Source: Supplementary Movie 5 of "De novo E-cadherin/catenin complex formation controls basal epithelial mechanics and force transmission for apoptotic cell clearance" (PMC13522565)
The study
The authors film living zebrafish embryos at blastula to gastrula stages to ask how the outer surface epithelium deals with dying cells and whether the adhesion receptor E-cadherin has a role. Cell death is induced in some cells by expressing the pro-apoptotic protein Bax.

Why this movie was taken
It looks at E-cadherin in unperturbed epithelium near an apoptotic target. The opening card reads: E-cadherin localization at an "epithelial arm" protrusion; epithelial arms are a type of protrusion from the basal side of epithelial cells. Cyan is E-cadherin-YFP, tagged at its endogenous locus; red is the membrane marker Lyn-tdTomato in Bax-expressing apoptotic cells, probably transplanted from a donor embryo. Single overlay panel, confocal fluorescence. A clock in minutes is printed, with 28.31 min on the last frame; it is unclear whether this is decimal minutes or minutes.seconds. A scale bar is drawn but its length is not given.

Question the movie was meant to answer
Where is the E-cadherin signal relative to the apoptotic target, and how do the signal and the target change over time?

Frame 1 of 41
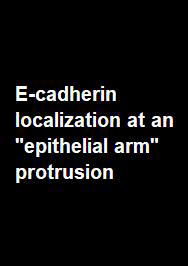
The system is the surface epithelium of the early zebrafish embryo, a one-cell-thick sheet (the enveloping layer) that seals the embryo over loosely packed deep cells. Its cells are held together by junctions that include E-cadherin, whose extracellular domains bind cadherins on neighbouring cells and whose tail links through catenins to actin. The embryo at this stage has no working macrophages, so dying cells must be handled by other cells. Earlier work in zebrafish showed that these epithelial cells can engulf apoptotic neighbours, using phagocytic cups and also arm-like basal protrusions that push targets around.

Here Bax, which permeabilises mitochondria and triggers caspases, drives selected cells into apoptosis, and Lyn-tdTomato marks their membranes. E-cadherin-YFP, made from its own locus, reports where cells place the receptor, but not only epithelial cells: deep cells also depend on E-cadherin, and in normal enveloping-layer cells it lies on lateral and basal membranes (PMC2700972). If E-cadherin helps an arm grip its target, it should concentrate where the two touch; if it serves only cohesion, it should stay mainly at cell-cell borders. An arm could also carry E-cadherin simply because it is basal membrane, so local enrichment matters.

The opening frame is only a title card naming an "epithelial arm", so it shows no cells, and the starting state of arm and target is still unknown.

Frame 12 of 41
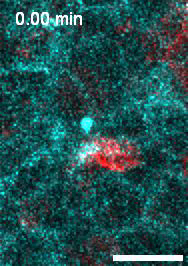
At the start of imaging, E-cadherin is already concentrated on one side of the apoptotic target, so contact was probably made before the clock began. The target is an irregular Lyn-tdTomato-rich body about twice as long as it is wide. Where E-cadherin-YFP overlaps its membrane signal, the patch is brighter than most of the surrounding tissue, while the target's opposite end shows no comparable accumulation. Such polarity fits an epithelial arm gripping the corpse through clustered cadherins, whose catenin-actin link could transmit pushing force.

Overlap alone does not prove this. The YFP may sit on the arm, on the target's own membrane if that cell carries the tag, or in membranes stacked within the optical section. The weaker, grainy bands elsewhere are probably cell borders, one of them leading toward the patch, but the arm's outline cannot be traced. A compact, very bright YFP spot lies just off the target with a short point directed at it; it could be a dense cadherin cluster or a cadherin-loaded vesicle, and nothing yet ties it to the arm.

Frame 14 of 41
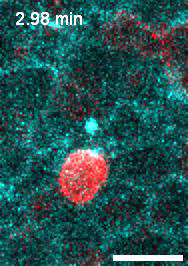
The apoptotic target first rounds up and only then moves off from its E-cadherin-rich side. By 1.49 min its elongated far part draws in toward the E-cadherin-YFP patch, which hardly moves, leaving a nearly round body. This fits relaxation or contraction of the dying cell's cortex, or adhesion holding one end while the rest retracts, but a change in the plane cutting it would look similar. By 2.98 min a larger oval has travelled almost a third of its own diameter, mostly away from the patch, as expected if an arm pushes it from behind; one such step is thin evidence.

E-cadherin-YFP stays polarised: the patch lies just inside the target's outline at 1.49 min, then thins into a cap on the rim it is moving away from, with YFP extending just beyond that rim. Staying at the trailing edge favours adhesion at a pushing contact over chance overlap, though target rolling and E-cadherin on the corpse itself remain possible.

The compact YFP spot loses its point and changes outline but keeps its place, so it is a real YFP-rich structure that could be part of an arm. No continuous arm is resolved.

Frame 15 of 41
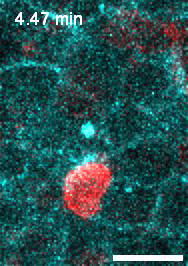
The apoptotic target keeps travelling away from its E-cadherin-rich side, moving about a quarter of its own diameter in 1.5 min. A curved cell border farther off hardly shifts, so tissue drift no longer explains the motion well. The E-cadherin-YFP patch follows at the trailing edge, now spread as a tuft mostly just outside the corpse, with overlap along the adjoining rim. YFP lying beyond the target's membrane fits the tip of an epithelial arm better than cadherin on the corpse alone, although the arm's shaft remains unresolved.

A faint Lyn-tdTomato wisp beside the tuft may be target membrane held back by adhesion, or a shed fragment.

The target also becomes bean-shaped, with its indentation on a flank away from the patch; this is probably cortical contraction or blebbing, or squeezing by unlabelled neighbours. The bright YFP spot moves the same way as the target but less than half as far, so the gap between them widens; it may be loosely linked to the moving contact or simply carried by local flow.

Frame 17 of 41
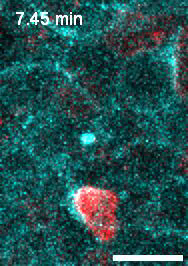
The apoptotic target is pushed further and changes course, and its E-cadherin contact shifts to a new flank, still behind the direction of travel. It advances slowly to 5.96 min, then faster and sideways by 7.45 min, covering nearly half its own length in about 3 min. Over the same steps, the E-cadherin-YFP tuft becomes diffuse, then a broad crescent forms along the adjoining flank, with YFP outside the corpse and overlap along its rim. An epithelial arm spreading around the corpse, building a wider cadherin contact, probably explains this. Rotation of a fixed patch, or a different optical section, could look similar. A faint YFP band leads back from the crescent, but is too weak to identify as the shaft.

The target's indentation deepens, then its far end narrows into a lobe, probably through blebbing or squeezing between deep cells.

The bright YFP spot keeps pace with the target's first step, then is left behind as the target turns, so any link between them is loose or was released; its identity remains unclear.

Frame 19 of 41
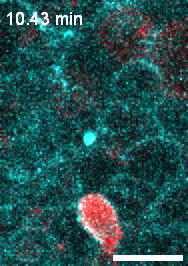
E-cadherin comes to line most of the apoptotic target's edge in this plane, while the target moves more slowly, narrow end first, by about a sixth of its length in 3 min. The lobed body smooths into a teardrop by 8.94 min and a slimmer oval by 10.43 min, probably as its cortex relaxes or as it is squeezed between deep cells. The E-cadherin-YFP crescent outside the corpse first retreats to a cap at the broad rear corner, then becomes a thin bright line overlapping most of that flank, with only small YFP patches beyond it. An arm flattening against the corpse could convert a bulky tip contact into a longer adhesive interface.

A fainter YFP-positive rim builds up on the opposite flank and around the rear, so that detectable YFP spreads from about half of the outline at 7.45 min to about nine-tenths at 10.43 min. In another movie of this study, E-cadherin lines a phagocytic cup in much the same way, so the epithelium may be starting to wrap the target. The corpse's own cadherin, contact with deep cells or a different cut through the corpse would look similar, and engulfment is not established.

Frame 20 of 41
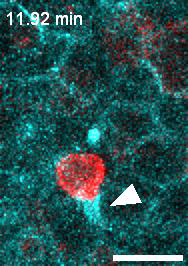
An epithelial arm is probably now driving the apoptotic target back the way it came. In 1.5 min the corpse reverses by most of its own length, its largest step so far, while the nearby bright YFP spot and the surrounding cell borders barely move. For the first time, E-cadherin-YFP forms a short, thick stalk, which the authors mark with an arrowhead. It meets the target's tapered rear, fades away from it and fills space the corpse has just left. The stalk carries little Lyn-tdTomato, so it is unlikely to be a tether of target membrane. YFP overlaps the target at this junction, as expected if cadherin couples a pushing tip to its cargo, though a pull from the front cannot be excluded.

The corpse also rounds up and its centre dims while its rim stays bright, as when a membrane-labelled body is cut nearer its middle. Neighbouring borders keep their pattern, so a large refocus does not explain the reversal; the corpse itself may have rolled or moved in depth.

The thin YFP lining of the last frame shrinks from about nine-tenths of the outline to about four-tenths, concentrated at the stalk, so any wrapping that had begun did not hold.

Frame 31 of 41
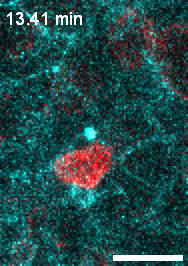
The epithelial arm probably keeps pushing the apoptotic target in its new direction, but more gently: the corpse advances only about a fifth of its length in this single 1.49 min step, after its large reversal. The E-cadherin-YFP structure follows and stays against the rear flank, so contact persists as the target moves. The stalk has become a shorter, dimmer tuft with two brighter strands around a weaker centre, and YFP overlap is reduced to a thin, patchy rim. An arm tip spreading or folding against the corpse could produce this, as could partial retraction with loosening cadherin contact. A shaft tilting out of the optical section would also look shorter and fainter.

The corpse turns from round to angular, with a flatter rear and a forward corner close to the bright YFP spot. Compression between the arm and unlabelled cells ahead may explain this, although its rim has dimmed almost to the level of its centre, which hints at a slightly different cut through the corpse. The opposite flank gains no E-cadherin cap, so wrapping remains unsupported.

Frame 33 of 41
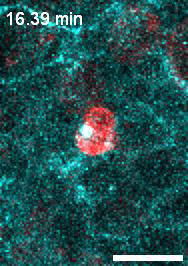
The apoptotic target is pulling away from the E-cadherin-rich tuft behind it. It advances about a fifth of its length by 14.90 min, then roughly half a length by 16.39 min, while the tuft stays nearly in place and a gap opens. The tight contact at 13.41 min was therefore short-lived. By 16.39 min a new, diffuse YFP band fills space the corpse has just left and points to its rear. This may be the arm extending in pursuit, or a border coming into focus; residual momentum cannot carry a corpse at this scale, so another contact, an unresolved arm or neighbouring cells must be moving it. Distant borders shift a little in a similar direction, but by no more than about a fifth of the corpse's larger step, so tissue flow is a minor contributor.

The corpse runs into the nearly stationary bright YFP spot, which overlaps its leading rim by 14.90 min and sits in a notch of its flank by 16.39 min. A smaller overlap appears on the opposite rear flank. These could be new cadherin contacts or stacked membranes. The corpse's smaller, two-lobed profile fits local squeezing or blebbing, or a changed section.

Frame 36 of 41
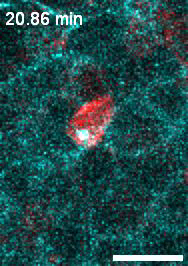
The apoptotic target slows, creeping on by only about a fifth of its length in 4.5 min, and changes shape while overlapped with the bright E-cadherin-YFP spot it ran into. It puts out a broad, faint side lobe by 17.88 min; at 19.37 min the lobe is gone, leaving a faint Lyn-tdTomato wisp where it had been, and the body elongates away from the diffuse YFP band, becoming slim and tapered by 20.86 min. This fits a bleb that collapses and leaves membrane behind, then squeezing between neighbours, though a changed section could contribute. A dimmer, round Lyn-tdTomato-positive body, probably another donor-derived cell, lies directly ahead, and the corpse's leading end comes up against it, so obstruction may explain the slowing.

The spot hardly moves while the corpse slides past it, so it shifts from a flank notch to the rear end. Overlap has now lasted about 6 min, which makes a passing encounter less likely: it could be a cadherin-rich anchor, or a vesicle above or inside the corpse. A smaller YFP overlap persists at the rear rim, with a pale overlap along one adjoining flank.

The YFP band behind still points to the rear and comes close to it, but is fainter at 20.86 min. Some neighbouring borders fade as well, so the arm's retraction cannot be inferred, and renewed pushing is not evident.

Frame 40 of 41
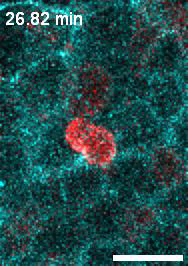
The apoptotic target moves back toward the E-cadherin-YFP band, and contact is re-established. After rounding up by 22.35 min and barely moving to 23.84 min, it travels in the last two steps, for a net shift of about a third of its length while the surrounding borders stay put. The band's near end advances little, so the gap closes mainly because the corpse returns. That argues against a simple push by this arm; cadherin-coupled retraction, squeezing by neighbours or another unseen arm could do it. As the corpse draws off the dim, round Lyn-tdTomato-positive body it had been touching, short Lyn-tdTomato strands span the space between them at 25.33 and 26.82 min, as adhering membrane would when two cells part.

The bright YFP spot now travels with the target, passing from inside its profile to straddle its rim by 25.33 min. By 26.82 min it has dimmed to a pale overlap at the tip of a band leading away. The spot is therefore more probably a cadherin cluster at an arm tip than the stationary anchor or internal vesicle I suggested, though refocusing could produce this apparent link.

The corpse becomes bean-shaped with its notch at this contact, as local adhesion or pressure would produce. E-cadherin lines only about a quarter of its outline, so engulfment remains unsupported.

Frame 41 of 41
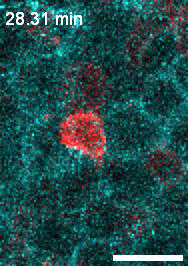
The apoptotic target stays in contact with E-cadherin at its notched flank, but that contact weakens as the corpse shifts by about a fifth of its length in 1.49 min. Surrounding borders share part of that step; relative to them it moves by about an eighth of its length, mainly away from the contact side, so the return toward the E-cadherin-YFP band is not sustained. The notch opens into a flattened flank with only a thin, patchy YFP overlap, and the bright cluster and narrow band leading from it become diffuse. An arm tip spreading or releasing its cadherin cluster could do this; the neighbouring border pattern is largely kept, so a large refocus is less likely.

The corpse turns from bean-shaped to blunt and tapered. The faint Lyn-tdTomato wisp at its narrow end was already beside the corpse several minutes ago, so it is probably membrane left behind or a trailing tether rather than something newly drawn out here.

Across the movie, E-cadherin accumulates repeatedly but unevenly at the target's contact sites, which supports adhesion at an arm. It lined most of the target's edge only briefly, at 10.43 min, and did not keep it enclosed, so uptake is not shown by 28.31 min, and a causal role for E-cadherin would need perturbation.

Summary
The surface epithelium of the early zebrafish embryo has to handle dying cells without working macrophages, and earlier work showed that its basal arms can push them. E-cadherin could grip a corpse by binding cadherin on it and linking to actin inside the arm.

Here E-cadherin-YFP already lies on one side of the Lyn-tdTomato-marked corpse at the start. The corpse first rounds up, then moves away as YFP forms a tuft at its trailing edge at 4.47 min and a crescent by 7.45 min. At 10.43 min thin YFP lines about nine-tenths of its outline in this plane. By 11.92 min most of that lining is gone and the corpse has reversed by most of its length, with a short YFP-rich stalk at its tapered rear, probably an arm pushing it. Contact loosens from 13.41 min and a gap opens by 16.39 min, while from 14.90 min the corpse overlaps a bright YFP spot. It then slows against a dim, probably donor-derived neighbour, elongates, and drifts back toward a YFP band by 26.82 min. At 28.31 min only patchy YFP touches one flank. Near-complete lining is brief, so uptake is not shown.

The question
The movie answers partly. E-cadherin-YFP is most concentrated locally, at the target's trailing flank once the target moves, in frames 14 to 19. It is clearest at frame 20 (11.92 min), where a YFP-rich stalk meets the target with overlap at the junction. The signal changes between patch, tuft, crescent, thin near-complete rim and stalk, separates from the target by frame 33, and is weak at frame 41. The target moves, reverses and changes shape, but remains one compact body apart from faint wisps and strands of membrane. The even 1.49 steps of the clock show that it reads decimal minutes.

One optical plane cannot show whether the YFP belongs to the arm or the corpse, or trace the arm to its epithelial cell. Whether E-cadherin is needed for pushing is untested here.

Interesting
1. The corpse keeps moving when the visible contact is lost (frames 31 to 33). Other arms or deep cells could move it; tissue flow accounts for no more than about a fifth of the larger step. I am fairly sure of the gap in this plane, but not of its cause. Fast volumetric imaging with all membranes labelled would test this.

2. A compact YFP spot is present before the corpse reaches it, overlaps the corpse from about 14.90 min, later travels with it, then fades. It could be a cadherin cluster at another arm tip or an endocytic vesicle; I have low confidence in either. Co-imaging E-cadherin with actin and an endosome marker, in three dimensions, would separate them.

3. E-cadherin briefly lines nearly the whole corpse at 10.43 min, much as it lines a phagocytic cup in another movie of this study, and is mostly lost one frame later. This could be an abandoned attempt to wrap it, or the corpse's own cadherin in a favourable section. The rim is clear, its owner is not. Tagging E-cadherin in the epithelium only would decide.

4. The corpse repeatedly indents, lobes and rounds within minutes, and its rear is tapered at the stalk. Blebbing, squeezing by neighbours or adhesive traction could contribute. The shape changes are clear, although refocusing may exaggerate them. Blocking ROCK only in Bax-expressing cells, or imaging myosin in corpse and epithelium, would help distinguish these.

